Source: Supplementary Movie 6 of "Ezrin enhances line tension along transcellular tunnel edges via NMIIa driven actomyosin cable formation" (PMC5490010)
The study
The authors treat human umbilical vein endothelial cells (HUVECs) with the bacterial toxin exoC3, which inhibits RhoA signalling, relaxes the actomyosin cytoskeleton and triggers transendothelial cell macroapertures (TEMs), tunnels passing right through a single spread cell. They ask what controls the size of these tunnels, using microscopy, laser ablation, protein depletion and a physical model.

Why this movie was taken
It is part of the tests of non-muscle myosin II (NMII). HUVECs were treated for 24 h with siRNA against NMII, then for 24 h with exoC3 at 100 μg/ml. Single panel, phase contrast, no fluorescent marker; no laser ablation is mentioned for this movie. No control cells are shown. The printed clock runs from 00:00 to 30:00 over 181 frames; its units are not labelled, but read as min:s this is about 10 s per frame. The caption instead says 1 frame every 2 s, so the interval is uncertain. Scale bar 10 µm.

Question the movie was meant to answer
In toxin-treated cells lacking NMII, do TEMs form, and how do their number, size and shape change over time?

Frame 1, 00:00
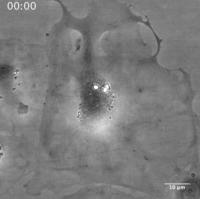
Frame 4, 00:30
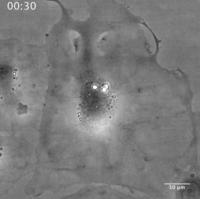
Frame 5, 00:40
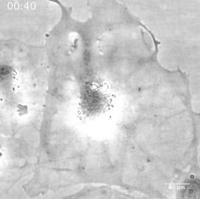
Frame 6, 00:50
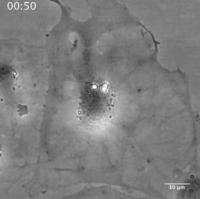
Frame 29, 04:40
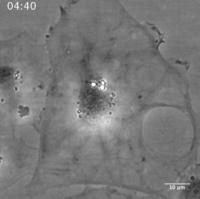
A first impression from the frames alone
Final tunnel outline matches a pale domain visible minutes before opening. Seen: a faint rounded outline about 23 µm wide is present from 00:00 where the first tunnel later stalls at about 24-25 µm. A pale rounded patch visible from about 08:10 is then filled by the tunnel that starts at its edge at 11:00 and stops at about 20 µm. Phase contrast makes such patches likely thinner sheet. Inference: in these cases maximum size may be set in advance by the border of a thin domain, rather than only by tension relaxation and rim stiffening. This alternative should be excluded when physical parameters are inferred from maximum size. The 30:00 tunnel outgrows its small pale lens, so this cannot be universal.

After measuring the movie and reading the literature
Tunnels outgrow the pale patches they open in
In one toxin-treated endothelial cell, a tunnel that opened in a clearly visible pale patch grew to almost twice the patch's area and a second roughly filled a fainter one, so a patch may mark where a tunnel opens but was not shown to fix how big it becomes.

Tests that would decide the claim could not be run: no height map exists, no set of cells links patch area to tunnel area, and no ablation compares inside with outside a patch. What follows rests mainly on one cell.

When RhoA is blocked, endothelial cells flatten and tunnels open through the sheet. The first reader saw two tunnels fill pale patches visible minutes earlier and proposed that the patch border sets maximum size in those cases.

Patches are visible at both sites: a faint one at the first tunnel from the first frames, and a clear one from about frame 46 where the 11:00 tunnel opens. The outline match holds for one of the two. The first tunnel is 1.06-1.28 times its domain (IoU 0.75-0.81 over 27 tracing settings), yet sweeps a dark rib about 8 µm aside. The 11:00 tunnel is 1.8-1.9 times its patch in all 36 settings, with borders pushed outward. The other six of eight traced tunnels had no stable prior border near their outline. A border that is carried along is not a fixed stop, so the reader's interpretation is not supported, though it cannot be excluded for the first tunnel alone.

A weaker statement partly survives: interiors were paler than rims beforehand in 7 or 8 of 8 tunnels, depending on the window. Individually only one or two exceed chance; combined p is 0.003-0.008, rising to 0.03-0.055 without the first tunnel and the halo-affected one, and the tunnels share one cell. Another band definition gives some negative contrasts, and equally strong contours occur elsewhere in 8-9% of positions.

Other movies do not help: 0 of 4 show the match. Movie 2 has no prior actin deficit inside its outline. Movies 1 and 8 are at chance, though coarse in time. In Movie 7 a hole spreads into an actin-poor zone after ablation and then outgrows it. I first read this as guidance by low actin, but the correlation has circular-shift p = 0.25 and nearly vanishes away from the ablated side, so I withdraw that support.

That pale means thin, and that compartments cause opening, are inferences. The source paper explains size by rim line tension and does not discuss such patches in the passages and figures examined. The nearest study, eLife 2024, already reports large F-actin-free zones after exoC3 and links low height to nucleation. What remains is a one-cell local illustration, with the claim about maximum size not upheld.

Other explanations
1. Domain border fixes maximum size (first reader): about 10% as a rule. For: T1 IoU 0.75-0.81. Against: T3 at 1.8x, T1's rib swept 8 µm, T8 outgrows its lens (1 of 1). May hold locally where T1 meets the lateral margin, which barely moves.

2. Confined geometry or chance: a large outline between nucleus and margin looks pre-fitted, and patches elsewhere are as strong. About 20%. For: 8-9% of other positions give equal contours, T1 shares the margin, most single tunnels are not significant. Against: combined contrast; T3's patch is plain to the eye.

3. Scar of an earlier resealed tunnel: about 10%, mainly T1, not exclusive. For: T8 opens inside T1's old site. Against: T3's patch grew under observation with no earlier tunnel seen there. T1's history is not filmed.

4. Optical or display artefact (halo, flicker, compression): about 5%. Against: patches persist across tens of normalised frames. T7 near the nucleus is unreliable.

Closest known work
PMC10959525 (eLife 2024, opened by keyword), nearest. Same: exoC3-treated HUVECs show a loose F-actin mesh framing large zones devoid of F-actin, and lower cell height favours membrane apposition and nucleation. Differs: height is a cell average, maximum size is attributed to membrane rigidity and tension, and I found no comparison of a local prior domain with the final outline. It cites Ng 2017, Tsai 2022, Boyer 2006 (not opened). Left as new: only a one-cell, same-site comparison of patch and tunnel.
PMC5490010 (source, opened): rim line tension sets size.
PMC8185649 (opened): WAVE at TEM rims during closure.
PMC3933692, PMC4737874 (abstract openings only): contractile rings around transcellular or leukocyte pores.

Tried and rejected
Border as a hard stop: rejected for T3 and weakened for T1. Growth direction guided by low actin in Movie 7, which I first favoured: withdrawn after circular-shift and ablation-side controls (ablation direction taken as about 180-210 degrees, inferred from Fig. 4d). Actin deficit before opening in Movie 2: none. Prior domain in Movies 1 and 8: not above chance. Stable border in T2, T4-T8: none near the outline. Movies 3, 4 and 9 not opened.

